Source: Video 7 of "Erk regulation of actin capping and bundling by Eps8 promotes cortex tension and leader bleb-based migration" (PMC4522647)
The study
The authors confine non-adherent human cancer cells between uncoated glass and an agar pad, and test how Eps8, a protein that both caps and bundles actin filaments, and the kinase Erk affect the actin cortex, blebbing and migration. Earlier work by others reported that Erk phosphorylation of Eps8 on S624 and T628 inhibits its capping activity.

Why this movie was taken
It tests those two Erk sites. An A375 melanoma cell (B-Raf V600E) was depleted of its own Eps8 by siRNA and expresses mouse Eps8 carrying S624A/T628A, which cannot be phosphorylated there (label 'Eps8 SATA'), tagged with the green fluorescent protein Emerald. The single greyscale channel shows where this mutant Eps8 is; brighter means more of it. Actin, membrane and nucleus are not separately labelled. Spinning disk confocal, one plane at the ventral side of the cell. 121 frames; the printed clock runs from 0 to 600 s, so about 5 s apart. Scale bar 5 µm.

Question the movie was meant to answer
When Eps8 cannot be phosphorylated at these sites, where is it found, and how do the shape and blebs of the confined cell behave over time?

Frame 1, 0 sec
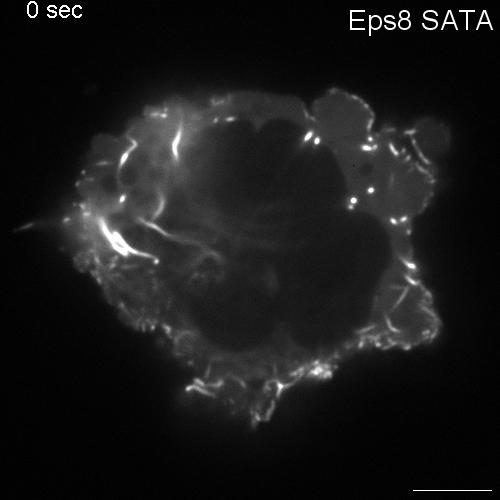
A confined A375 melanoma cell has little to grip, so its shape depends largely on the actin cortex, the thin contractile mesh beneath the membrane. In blebbing cells generally, myosin-driven pressure pushes membrane outward where the cortex tears or detaches; cytosol fills the bulge, then a new cortex assembles beneath it and can pull it back. Eps8 can cap filament barbed ends, limiting growth, or bundle filaments side by side. Because this mutant cannot be phosphorylated by Erk at two sites, its capping should escape that inhibition, despite B-Raf V600E driving the Erk pathway.

At the start, the mutant Eps8 is distributed unevenly. It lines much of the margin as broken patches and short rods, and concentrates in thick, curved cables several micrometres long inside the cell, probably actin bundles, suggesting that the mutant still associates with bundled actin. A dimmer pool fills the cytoplasm, while the large lobed dark area is probably mostly nucleus, which excludes it.

The cell already carries several rounded blebs. One has a dotted Eps8 rim, suggesting a rebuilding cortex; a fainter neighbour bulges beyond an Eps8-rich line, perhaps cortex left at its base. Whether these blebs are growing or retracting cannot be told from one frame.

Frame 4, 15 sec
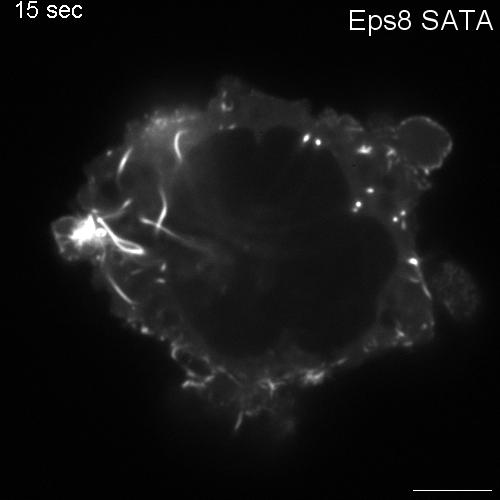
The cell is replacing its cortex bleb by bleb within seconds, with mutant Eps8 joining the new cortex. The faint bleb beyond an Eps8-rich line gains a patchy rim by 5 s and a nearly continuous one by 15 s, while the line at its base disappears. This supports the earlier guess that the line was old cortex, now dismantled as a new one forms beneath the membrane. The neighbouring Eps8-rimmed bleb shrinks back, consistent with a contractile cortex. On the same side of the cell, a new bleb swells past an Eps8-lined margin with only faint, speckled Eps8, so its rim has probably not yet been built.

At the opposite end, the thin process is lost as Eps8 gathers into a dense mass behind a small rimmed bulge, perhaps bundles pulled together by contraction. Most internal cables persist but bend; the thickest keeps its loop and loses its tail, by breakage, disassembly or leaving the focal plane.

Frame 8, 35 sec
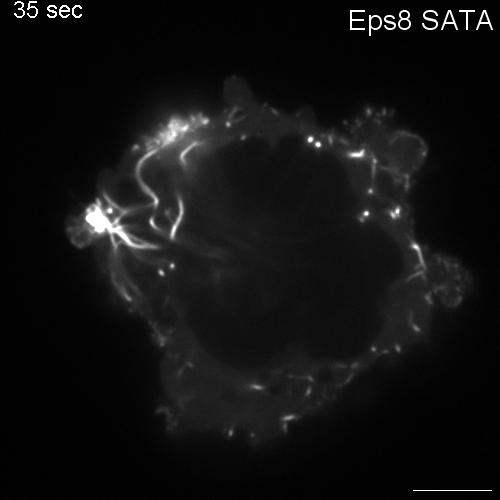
The cell keeps rebuilding and contracting its cortex at the flanks while a broad new protrusion opens along the side below the nucleus. The recent bleb that had only speckled mutant Eps8 acquires a patchy rim and pulls slightly inward, supporting the earlier reading that its cortex was not yet built; the Eps8-lined base remains beneath it, so old cortex is not always cleared first. The older rimmed bleb continues to shrink.

Below the nucleus, the Eps8-rich margin breaks into scattered rods, and dim cytoplasmic Eps8 fills a wide bulge beyond it with little continuous rim, probably pressure-driven expansion through weakened cortex.

At the opposite end from the rimmed blebs, the dense mass compacts and moves inward as its bulge shrinks. Its looped cable opens into a fan, and separate rods become a continuous S-shaped cable reaching an increasingly Eps8-rich margin patch. Bundles may be joining or being drawn together by myosin, although cables entering the focal plane could look similar.

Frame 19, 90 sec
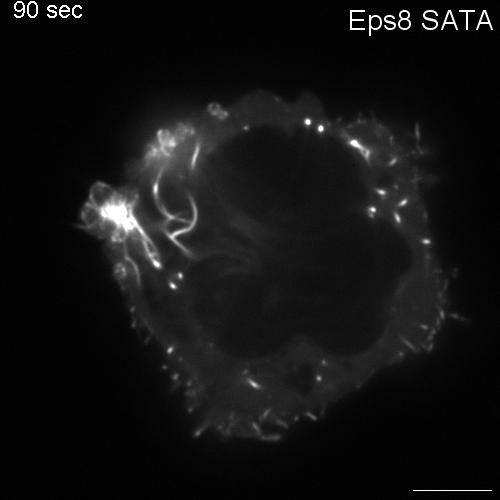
The cell now retracts the older blebs on its right flank while blebbing shifts to the cable-rich end. By about 60 s the speckled bleb beside the nucleus has been drawn back, and the rimmed one above it also collapses. Both leave a margin studded with Eps8 rods and thin spikes, either retraction fibres or small actin-bundle protrusions. The broad bulge below the nucleus stops advancing and gains rods along its edge, consistent with cortex or bundles assembling there.

Beside the dense mass, a faint bleb with almost no rim swells until about 55-60 s and shrinks to a speckled remnant by 70-75 s. Meanwhile the older rimmed bleb outside the mass enlarges again and a second rimmed lobe opens between them, making a rosette by 80 s. Strong mutant Eps8 nearby evidently does not prevent blebbing. The mass's fan of cables draws into a narrow hairpin. The S-shaped cable meets its curved neighbour in a loop that opens into a branched figure while its link to the margin patch fades, so that connection was temporary. Myosin-driven sliding and bending is likely, though focal drift could contribute.

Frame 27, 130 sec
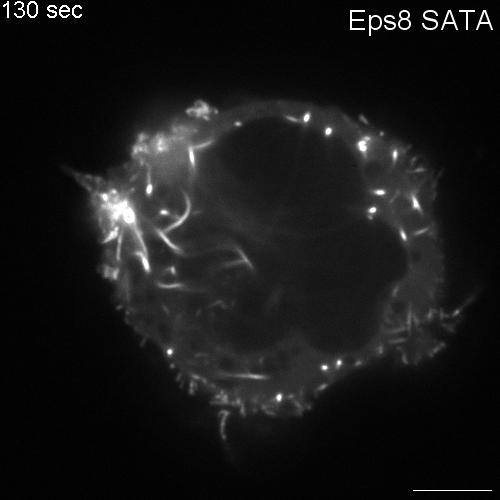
The cell is now mostly withdrawing its protrusions, while its internal bundles break and rearrange. The rosette of rimmed blebs at the dense mass persists until about 120 s, then collapses by 125 s into a jagged, rod-studded margin with a pointed process. This fits contraction of the Eps8-bearing cortex built earlier. The mass itself resolves into separate spots and short cables.

The broad bulge below the nucleus also pulls back, trailing an Eps8-containing strand from about 105 s; its appearance during withdrawal favours a retraction fibre there. Two shallow, dim bulges above the nucleus flatten without a clear Eps8 rim, so retraction may not need much mutant Eps8. The right flank swells slightly with a sparse rim, while rods and spikes crowd its lower corner.

Inside, the branched figure loses one arm by 125 s, leaving bright spots, probably through severing or contraction. Elsewhere, spots and short rods lengthen into cables, by assembly, alignment or entry into focus.

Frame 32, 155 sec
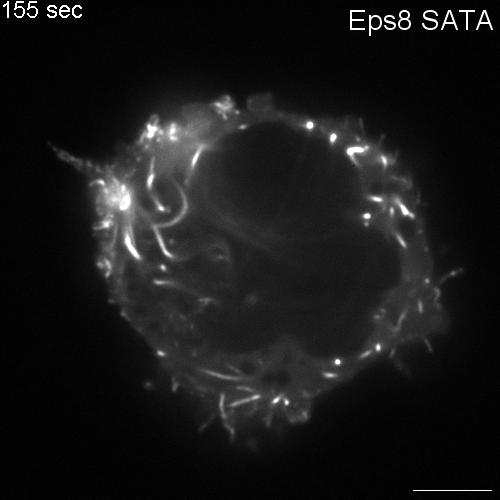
The cell keeps blebbing on a small scale while its Eps8-bearing bundles join and reorganise. Above the nucleus, a dim bleb without a clear rim emerges by about 140 s and swells to 150 s. By 155 s it is smaller and more angular with a faint edge, so its cortex has probably begun to form and contract with little mutant Eps8. The right flank draws inward, but a dim bulge opens past the rods at its lower corner by 155 s, probably where the cortex is locally weak.

Near the dense mass, a rod and a separate spot become linked into one curved cable by 155 s, consistent with end-to-end bundling or growth, though a cable settling into focus could look similar. The branched figure over the nucleus fades to a faint ring, through disassembly or leaving the plane. Below the nucleus, several cables splay toward the margin, and the trailing strand shortens and thickens into a rod, consistent with a retraction fibre being drawn in.

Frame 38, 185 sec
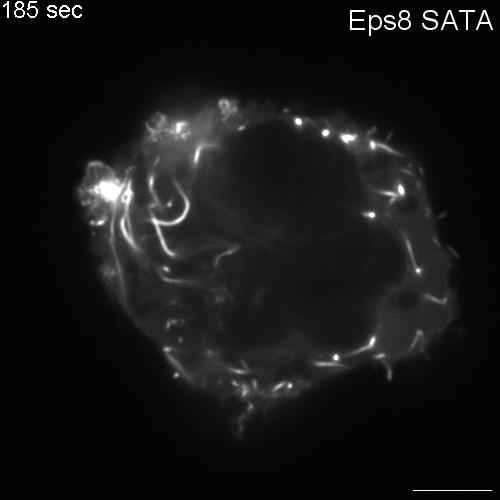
The cell is again blebbing at the cable-rich end as the mutant Eps8 there gathers more tightly. The pointed process beside the dense mass fades along its length without clearly shortening, and a faint streak still marks it at 175 s, so it has probably left the focal plane rather than been drawn in. Its base widens at 160 s, and from about 165-170 s a bleb with a thin Eps8 rim rounds out there, still present at 185 s. The mass brightens and compacts, and a long cable extends from it along the adjacent margin, consistent with bundles being gathered by contraction while a new cortex forms outside them.

At the lower right corner, the dim bulge expands quickly until about 170 s and then broadens along the flank, gaining only a patchy rim and scattered rods. Below the nucleus, the remaining protrusion draws in, crowding its rods together and leaving a strand behind. The small bleb above the nucleus flattens.

The hooked cable dims around 165-170 s and returns in much the same shape, while the faint ring reappears as a branched cable. Its earlier fading was therefore probably partly movement out of focus.

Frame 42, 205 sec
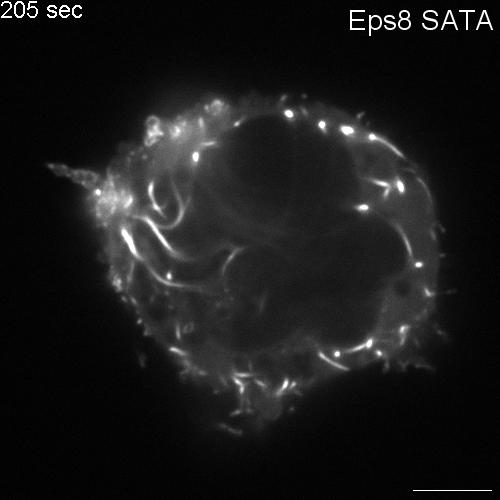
The cell draws in its right flank while the cable-rich end loosens its mutant Eps8 mass and reshapes its bleb. Between 190 and 200 s the thin-rimmed bleb there narrows as an Eps8-bearing process brightens again beyond it, with about the length and position of the one that faded around 165 s. It therefore probably stayed attached out of focus rather than forming anew, and the bleb emptied into or contracted against its base. The mass meanwhile dims and spreads into a granular patch, and the cable along the adjacent margin is largely lost, so the earlier gathering was temporary; disassembly or focal shift could explain it.

Deeper inside, the hairpin becomes one thick cable continuous with a neighbouring curved cable by 200 s, suggesting end-to-end joining. Near the nucleus, a bent cable shortens into a bright spot and a separate rod, probably by severing or contraction.

The lower-right bulge retracts, leaving spikes outside its margin. Their appearance during withdrawal favours retraction fibres. Below the nucleus, a small, dim bulge emerges among the rods by 205 s.

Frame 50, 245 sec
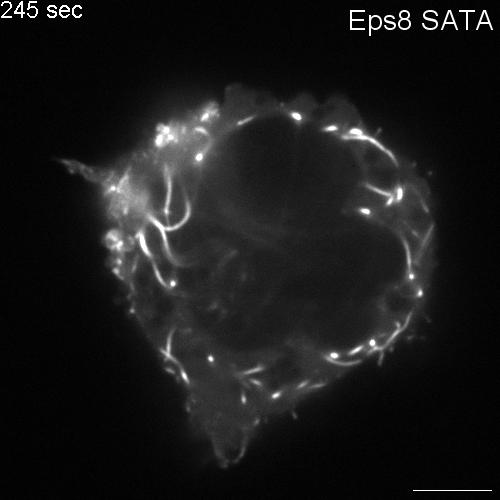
The cell is pushing out at two sites while parts of its cable-rich end contract. Below the nucleus, the small dim bulge gives way to a looped, Eps8-edged remnant and trailing strand by 220-225 s. A second strand extends beside the first by 230-235 s, and only then, between 235 and 245 s, does dim cytoplasmic Eps8 fill the space between them, making a broad, tapered protrusion with a U-shaped edge. The strands thus came before the filling; cytosol was probably pushed along an older remnant, although a protrusion settling into focus edge-first could look similar.

Above the nucleus, shallow swellings become distinct rimless blebs from about 235 s. Bright Eps8 spots and cables persist beneath them, so bundled material there does not prevent membrane from lifting away.

At the cable-rich end, a cluster of small rimmed blebs forms by 220 s and persists, while an older one compacts into a bright clump. Inside, a short hook lengthens into a rod meeting the looped cable, whereas a lower cable loses its tail and ends at a bright spot, consistent with bundle joining and severing, though focal shifts could contribute.

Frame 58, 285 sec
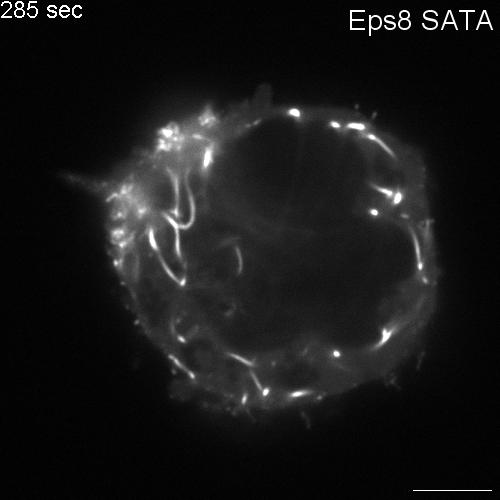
The cell pulls in its lower protrusion and rounds up, then yields along the lower right flank. The tapered protrusion loses its U-shaped rim and collapses by 260-265 s into a ragged edge with short strands, probably through contraction of the cortex at its tip and sides. By 280-285 s a broad, low swelling fills with dim cytoplasmic Eps8 beyond the lower right cables. It lacks a continuous rim, while the cables inside it condense into a bright clump, consistent with membrane moving off a contracting bundle layer. Above the nucleus, the rimless blebs mostly flatten, leaving one narrow, dim bulge.

Below the nucleus, long cables appear by 260-265 s and form an angled chain ending at a bright spot, through joining or entry into focus. At the cable-rich end, the looped cables largely hold their shape, so some bundles outlast individual blebs. The nearby rimmed blebs compact into clumps, and the tapered process fades, perhaps by leaving the focal plane.

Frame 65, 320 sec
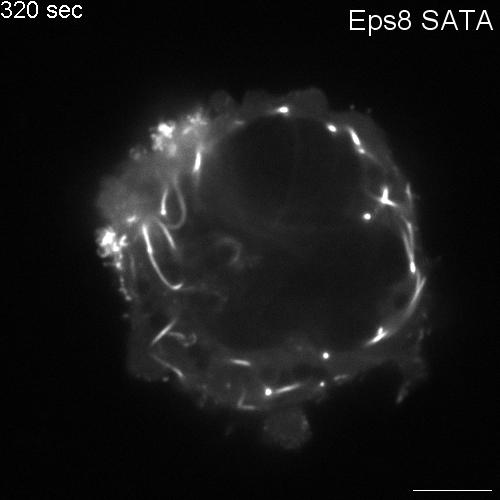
The cell reopens blebs around much of its edge while its older cortex contracts. At the cable-rich end, the tapered process is gone by 295 s, and the speckled margin behind it swells into a smooth, rimless bulge by 310 s. On either side, rimmed blebs have collapsed into dense mutant-Eps8 clumps, so pressure probably found the weaker cortex between them.

Above the nucleus, several rimless blebs rise by 310 s past persisting Eps8 spots. Below it, a round bleb appears faintly around 300 s and has a speckled rim by 320 s, consistent with early cortex assembly; its narrow connection to the cell is barely visible. The lower-right swelling draws in, leaving a dangling strand, while cables along the right flank line up into a nearly continuous arc.

Inside, the looped cable loses continuity with the lower pair. One lower cable extends a tail toward the nucleus by 300 s, then ends in a hook by 320 s, through brief growth and loss or movement through focus.

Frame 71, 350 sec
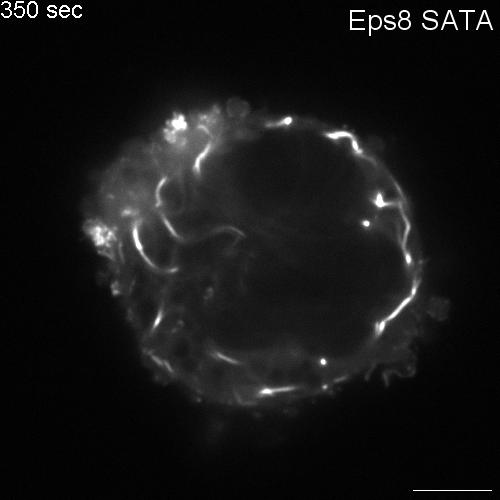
The cell contracts around most of its margin and bulges slightly further at the cable-rich end, which suggests that pressure shifts toward the weaker cortex there. The bleb below the nucleus, which had gained a speckled rim of mutant Eps8, shrinks from 330 s and is gone by 340 s, supporting the reading that its new cortex was contractile. Most rimless blebs above the nucleus flatten, leaving a small, thin-rimmed one. A small bleb also appears outside the right-flank arc at about 325-330 s, so even a nearly continuous bundle layer does not seal the membrane.

That arc becomes kinked as the margin draws in, and separate pieces above it join into a bent cable, consistent with stiff bundles being compressed and buckling. At the cable-rich end, the loop loses its nucleus-facing limb by 350 s while an inner cable links with the faint arc over the nucleus into one S-shaped cable. Severing and end-to-end joining are likely, though focal shifts could contribute.

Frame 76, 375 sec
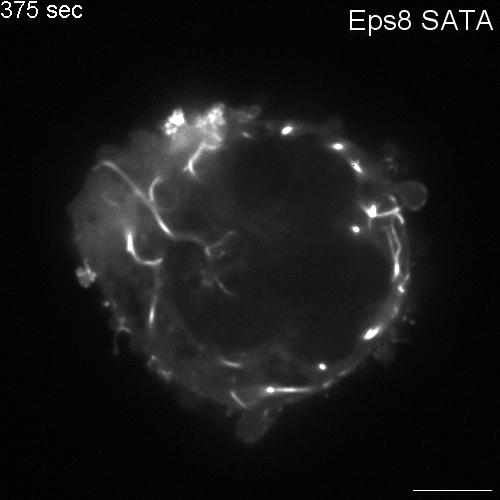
The cell breaks up its right-flank bundle arc as a new bleb opens beside a failing link. The link between the kinked cable above and the flank thins, and a hazy bleb already shows just outside it at 360 s. By 365 s the link has parted and the bleb is round and sharp, with a thin mutant-Eps8 rim by 375 s; the cable above has condensed into two spots by then. Weakened cortex probably let pressure lift the membrane, but bleb growth and bundle loss overlap too closely to say which came first. Further down, one cable separates into parallel strands, and the long lower rod shortens abruptly to a bright clump between 365 and 370 s, suggesting severing or contractile collapse.

At the cable-rich end, the dense marginal clump disperses by 360 s and a smooth bulge expands there, again where Eps8-rich material has been lost. A cable faintly visible across the bulge brightens and joins the S-shaped cable by 375 s, through assembly or settling into focus; that cable's tip over the nucleus frays into branches.

Below the nucleus, another bleb becomes distinct by 370 s, with a faint rim.

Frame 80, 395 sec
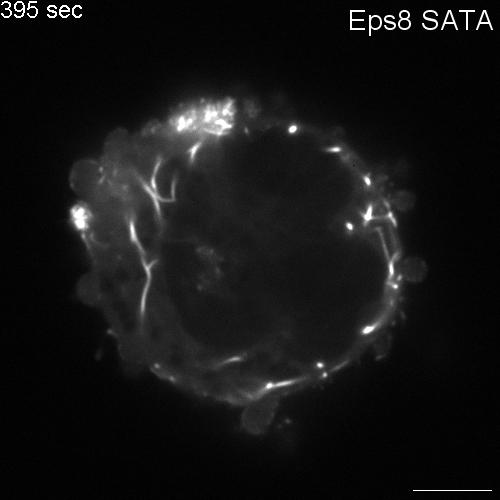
The cell contracts its cable-rich end, and blebs open at several other places around its edge. Two small rimless blebs by the outer cable tip rise at 375-385 s and mostly flatten as the smooth bulge there draws in. By 390 s a separate, larger bleb about 2 µm across has opened at the bulge's upper corner, within about 5 s, and carries a thin mutant-Eps8 rim at 390-395 s. Just below it, Eps8 condenses into a dense clump over the same time, suggesting that cortex gathers locally as neighbouring membrane is pushed out. The two clumps farther along also merge by 385 s.

Inside, the S-shaped cable loses its span over the nucleus by 385 s; the isolated pieces fade into granules by 395 s, and its outer end fades too. Severing and disassembly are likely, though defocus could contribute. Meanwhile the hook and lower rod join into one branched cable by 380 s, then straighten, consistent with tension along it.

On the right flank, the older bleb dims and shrinks as another appears lower down by 390 s. The bleb below the nucleus persists with a faint rim, so retraction can lag behind Eps8 arrival.

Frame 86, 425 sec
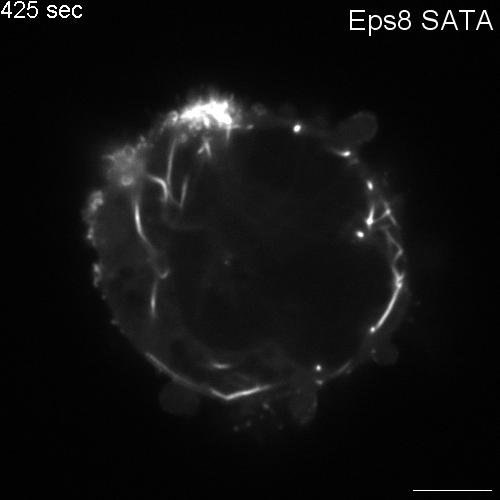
The cell contracts its cable-rich end while blebbing moves to weaker sites elsewhere. The thin-rimmed bleb at the upper corner collapses by 405 s into a granular patch of mutant Eps8, which then bristles with fine spikes. The neighbouring bleb farther down also collapses, leaving an Eps8-rich strip, consistent with contraction of newly built cortex. The dense clump between them spreads into a string of patches, whereas the merged clump nearer the nucleus brightens and grows spiky. These spikes could be retraction fibres or small bundle protrusions.

Below the nucleus, the bleb that had lingered with a faint rim is withdrawn by 410 s, leaving specks, as another opens beside it. At 425 s a dim, rimless bleb stands outside a long Eps8 cable, again showing that a bundle does not seal the membrane. Above the nucleus, another bleb swells from 405 s and gains a faint edge.

The branched cable parts at 410 s but looks linked again by 415-420 s, through rejoining or brief defocus. On the right flank, older blebs retract and the lower cable lengthens.

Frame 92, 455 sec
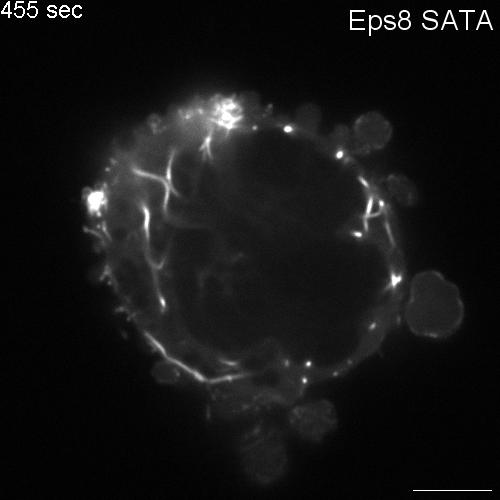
The cell loses its strongest right-flank bundle and then throws out its largest recent bleb beside that site, a clearer case of bundle loss preceding blebbing. The long lower cable is still continuous at 435 s, a faint stub by 440 s and only a bright spot by 445 s, through severing or contraction. No bleb shows outside it at 440 s, but a smooth, rimless one about 3.4 µm across stands there by 445 s; it reaches about 4 µm and gains a thin mutant-Eps8 rim by 450 s. Pressure probably lifted membrane where the cortex had weakened, with new cortex following within seconds.

Below the nucleus, the rimless bleb outside the persisting cable shrinks and gains a faint rim, while two dim blebs project farther along. Others enlarge above the nucleus.

At the cable-rich end, the spiky patch disperses into diffuse Eps8 as the neighbouring marginal clump compacts and brightens, and the merged clump shrinks. Inside, a V-shaped cable rounds into a loop, then shortens into crossed strands, consistent with sliding and bending, though focal shifts could contribute.

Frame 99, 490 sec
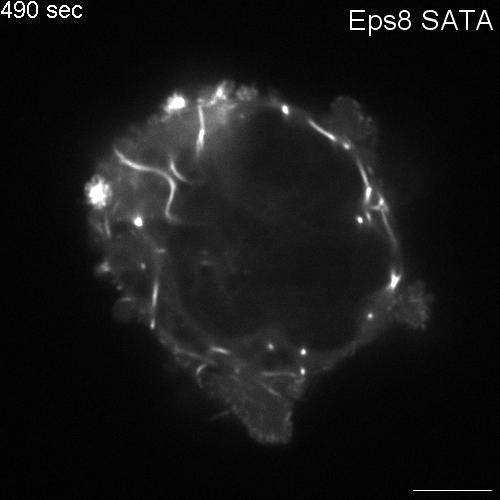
The cell now contracts its recent blebs while its right-flank bundle layer reassembles. The large bleb there holds its size until about 460 s, then its outer edge draws in, about 1.8 µm in all by 490 s, leaving a crumpled, speckled remnant, as expected if the cortex under its thin mutant-Eps8 rim became contractile. Its outline is already scalloped by 465-470 s, so that cortex pulls unevenly. Higher on that flank, isolated spots lengthen into rods that form a nearly continuous arc by 480 s, by assembly, alignment or entry into focus. A new dim bleb still stands outside it.

Below the nucleus, one dim bleb gains a rim by 460 s and swells until about 470 s as its neighbour shrinks. It then contracts into a tapered, Eps8-edged protrusion. The long cable beside its base fragments, so bundle loss here follows blebbing rather than preceding it.

At the cable-rich end, a rod condenses into a bright spot and its tail fades, probably through contraction or severing. The crossed strands resolve into an S-shaped cable and a separate arm, and a compact marginal clump forms by 470-480 s as the neighbouring patch breaks up.

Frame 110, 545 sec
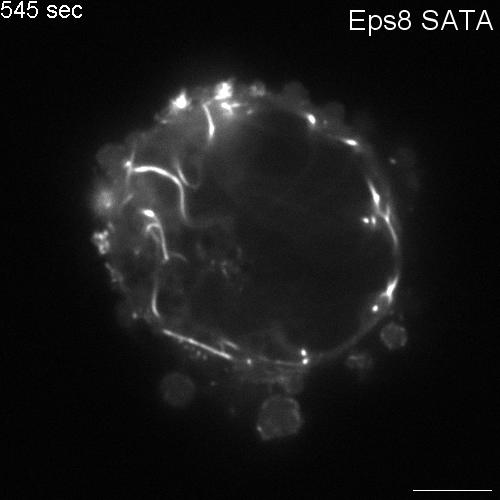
The cell retracts its tapered protrusion and seals that side with a bundle layer, yet blebs still escape beyond it. The protrusion collapses into a ragged remnant by 510 s, and over the same time scattered rods along the lower margin become a long mutant-Eps8 cable, through joining, alignment or entry into focus. A round, nearly rimless bleb stands at the lower right by 510 s and a larger one below the remnant by 520 s. Both gain thin rims and then shrink, repeating the cycle of cortex assembly and contraction. Their necks are scarcely visible, probably because they lie out of plane. Another dim, rimless bleb appears by 545 s.

At the cable-rich end, the brightest marginal clump disperses by 510-515 s, and a rimless bleb swells beside the S-shaped cable's outer end by 530 s. Inside, the bright spot regains a tail by 510 s and becomes a hooked cable, so its earlier condensation was reversible or partly focal. The right-flank arc separates into pieces above but persists below.

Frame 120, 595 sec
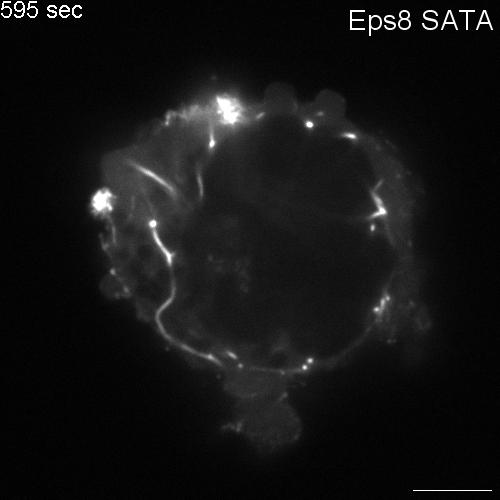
The cell nears the end of the movie still cycling its cortex, contracting old blebs and opening new ones where mutant Eps8 is sparse. The rimmed blebs below the nucleus shrink away by about 570 s. A curved Eps8 strand appears there from 575 s, and a dim bleb swells past it from 585 s; by 590-595 s its outer edge shows the first trace of a rim. By 595 s the bleb's dim connection to the cell is visible, although a thin Eps8 line persists at the base. On the right flank, the bundle arc breaks into a kinked cable and spots as cytoplasm swells outside it, again consistent with weakened cortex.

At the cable-rich end, a diffuse marginal patch begins to condense by 555 s and is a compact, spiky clump by about 565 s; of the two clumps above, one disperses and the other enlarges. The hooked cable uncoils, straightens and becomes continuous with the lower marginal cable, probably by joining under tension, while the S-shaped cable loses its nucleus-facing limb by severing or defocus.

Blocking Erk phosphorylation at these sites therefore does not stop blebbing in this cell, but without a control its effect on bleb rate cannot be judged.

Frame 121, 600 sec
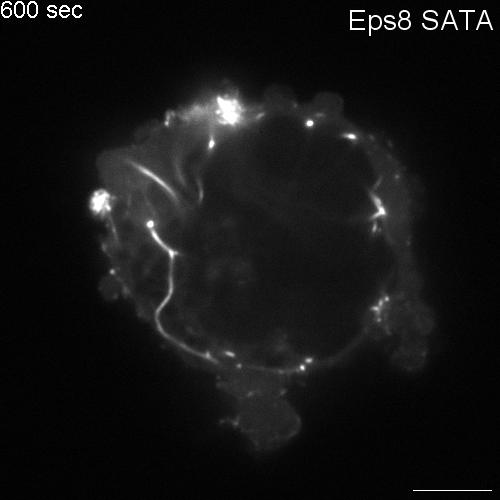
The cell is still blebbing at the last time point, with one bleb building cortex as another site opens. The bleb below the nucleus, swelling since about 585 s, becomes more angular, and the patchy rim of mutant Eps8 first traced on its outer side at 590-595 s is now sharper, with short rods at its neck. Eps8 was therefore reaching its edge within about 5-10 s of the bleb's appearance, while the Eps8 line at its base still persists. On the lower right flank, a dim, lobed bulge with a faintly speckled edge becomes distinct outside the fragmented bundle spots. Membrane probably gave way where that layer had broken, although a faint haze there at 595 s means part of the bulge may have come into focus.

At the cable-rich end, the smooth bulge pushes out slightly beside the marginal clump, which stays compact. The long cable keeps its link to the lower margin, supporting real joining, and its upper part shifts slightly as the side branch sharpens, consistent with bundles under tension.

